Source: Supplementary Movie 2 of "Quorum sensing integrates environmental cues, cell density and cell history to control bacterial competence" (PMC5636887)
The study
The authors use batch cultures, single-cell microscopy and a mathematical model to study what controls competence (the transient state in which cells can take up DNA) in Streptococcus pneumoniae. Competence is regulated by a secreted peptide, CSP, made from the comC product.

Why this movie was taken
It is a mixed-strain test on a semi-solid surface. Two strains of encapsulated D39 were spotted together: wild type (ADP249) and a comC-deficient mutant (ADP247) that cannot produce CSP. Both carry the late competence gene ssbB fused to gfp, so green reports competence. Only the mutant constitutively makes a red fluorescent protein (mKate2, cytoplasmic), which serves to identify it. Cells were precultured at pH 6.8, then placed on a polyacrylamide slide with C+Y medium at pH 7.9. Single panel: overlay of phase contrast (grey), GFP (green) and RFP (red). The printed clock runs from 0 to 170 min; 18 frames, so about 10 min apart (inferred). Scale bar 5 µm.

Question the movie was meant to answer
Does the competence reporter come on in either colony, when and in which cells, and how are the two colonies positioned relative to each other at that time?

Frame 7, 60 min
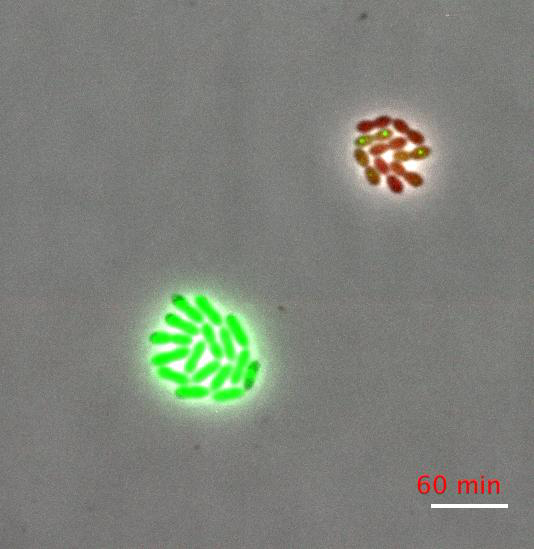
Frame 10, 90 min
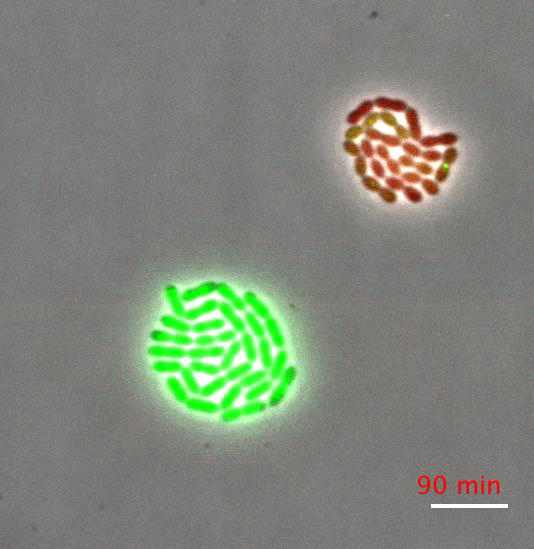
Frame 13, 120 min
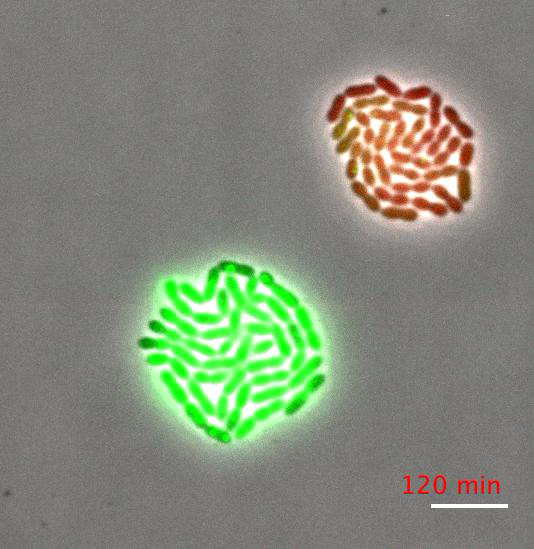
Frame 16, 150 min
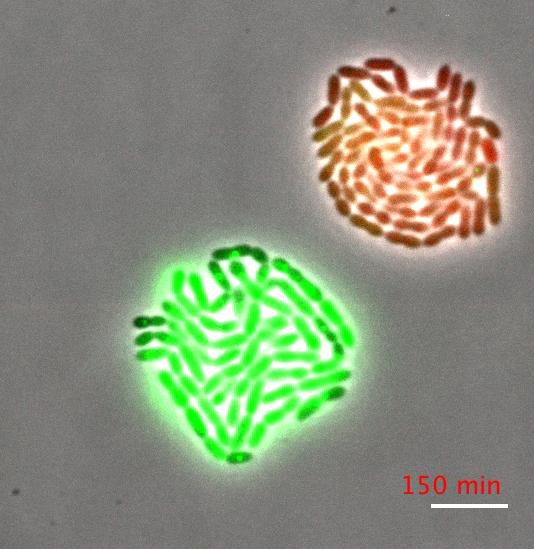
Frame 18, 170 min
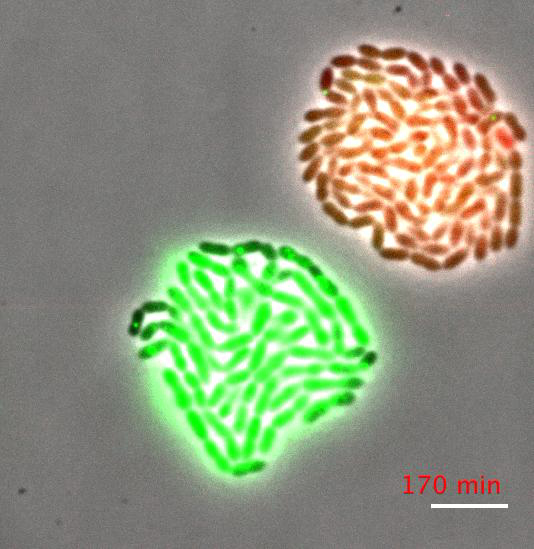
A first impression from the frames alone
The late wild-type responder appears to found a lineage that stays dim to the end. In the frames, one wild-type edge cell is still dark and patchy at 50-60 min, while siblings touching it are saturated. Cells at the same edge position keep dim ends at 70-90 min and form a dim pair or short chain through 170 min. The notes read edge dimming as shut-off plus dilution, but at this site the cells may never have reached full expression. Inference: ComD/ComE level or cell-cycle state at the time of CSP exposure may set a response amplitude that daughters inherit. If so, two routes lead to dim wild-type cells: weak onset here, and later loss elsewhere. Contact with saturated sisters did not bring this cell up in time, so local CSP may not be its limit.

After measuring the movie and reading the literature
Slowest competence responder leaves two fainter daughter cells
One bacterium at a colony edge switched on its DNA-uptake reporter more slowly than its sisters and its two descendants stayed somewhat dim, which is most simply explained by a smaller single pulse of a protein passed on at division, not by an inherited response setting.

What could not be tested comes first. An inherited response setting needs unclipped GFP, a promoter readout, a receptor reporter and a second CSP exposure; none is available. The one inheritance test that could be run was negative: in Movie 1 at 120 min, same-founder edge neighbours differ as much as other adjacent edge cells (23.7 against 20.9; 33 and 79 pairs).

The dim cell itself is real, as one lineage of 20 cells in one colony. It is second lowest at 40 min, before clipping, and lowest at 50 min (173; next 204; edge median 230). By eye and by linking it lengthens, constricts and becomes the dim edge pair seen to 170 min. But it does come up: its halves read 235-243 at 70 min, partly clipped, so its shortfall at the peak is unknown. It is not the darkest lineage at the end; left-edge cells fall to 92-156 while its dimmer daughter is near 200. Across the colony, onset rank no longer predicts final rank significantly at 170 min (rho 0.20, p=0.09), and the dimmest cell at 40 min was a different one that seems to catch up.

Movie 1, sampled every 5 min and less clipped, shows that weak onset does persist for a while. Of 10 lowest-decile founder objects at 70 min, 7 are still in the lowest decile at 95 min and 4 at 120 min; 8 are in the lowest quarter and none is above the median at 120 min (rho 0.50, n=106). The link survives control for edge distance and neighbours (0.31) and exclusion of poorly growing founders (0.47). Movie 5 shows no clear persistence but is too clipped to decide.

The simplest account is one competence pulse of unequal size, then passive sharing and dilution of protein. A roughly 30 min pulse followed by unresponsiveness and carry-over of reporter signal to daughters are published. Cause and mechanism are untested here. Stray light makes edge cells look darker, and low local CSP remains possible, since contact with bright sisters does not measure CSP; the paper itself raises uneven CSP.

The paper plots single-cell spread and counts 97 of 99 cells competent, but follows no lineages in Fig. 3, Supplementary Figs. 4 and 6 or the text read. The nearest paper opened, PMC7567608, reports 92-97% positive cells in snapshots. What remains new is small: weak responders, followed in two movies, keep their rank for tens of minutes and then lose it.

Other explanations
1. Inherited amplitude set by ComD/ComE level or cell-cycle state: 5%. For: onset rank persists for tens of minutes. Against: no sister resemblance beyond neighbours at 120 min; decay; later dimness lies after the expected pulse (about 30 min, then unresponsive, as described in PMC11237056), so daughters are not shown to respond anew.
2. Purely optical/display effect: 10%. For: halo of 27-52 units, lower green at edges. Against: 31-57 units below the next cell and the edge median at 50 min; Movie 1 persistence holds within edge cells and after neighbour control.
3. Less local CSP at an exposed edge: about 10%, may contribute. For: edge cells lag at onset (101 against 122 at 40 min); the paper suggests uneven CSP on the slide. Against: this cell lags edge peers, and some Movie 1 laggards are interior. Contact with bright sisters does not exclude it; CSP was not measured.
4. Sick or arrested cell: unlikely here (it grows), but fits two small interior Movie 1 objects of 74-92 px that do not grow. Leaving out founders that grew less than 1.2x, rho at 120 min is still 0.47.
Two routes to dim cells (weak onset, later loss): partly supported. Some late dim cells trace to bright ancestors (247-252), some to the laggard, but the second-lowest onset cell (204) gave the two darkest, so the routes are not cleanly separate.

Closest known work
Nearest: PMC7567608 (opened at passages): ssbB reporter positive in about 97% of cells with CSP and 92% spontaneously, regardless of cell length. Same: a low minority in the same reporter pathway. Differs: snapshots, weak cells not followed. What is left as new: following weak responders in time and showing that onset rank persists, then decays.
PMC7350252 (opened at passages): microfluidics; slow-maturing reporter fluorescence accumulates in daughters after competence. Same: carry-over. Differs: no weak lineages.
PMC7665891 (opened at passages): DprA and ComD foci vary between cells, proposed to alter responsiveness. Differs: not linked to lineage amplitude.
PMC11237056 (opened at passages): non-uniform onset, about 30 min pulse, unresponsive afterwards.
PMC5696345, PMC4927155, PMC6289044: abstracts only.

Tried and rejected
First Movie 1 correlation included the printed clock and debris as cells; masked and repeated. Movie 5 correlations (rho -0.06 to 0.54; 16-26 cells, 74-82% of pixels clipped at 100-150 min) show no clear persistence and are treated as underpowered, not as support. Sister-versus-neighbour test: negative at 120 min. Main-movie rank correlation is not significant by 170 min. Growth arrest of the laggard rejected. Whether it ever matched its siblings' peak is undecided because of clipping. A search on lineage inheritance of quorum-sensing responses found no pneumococcal match.

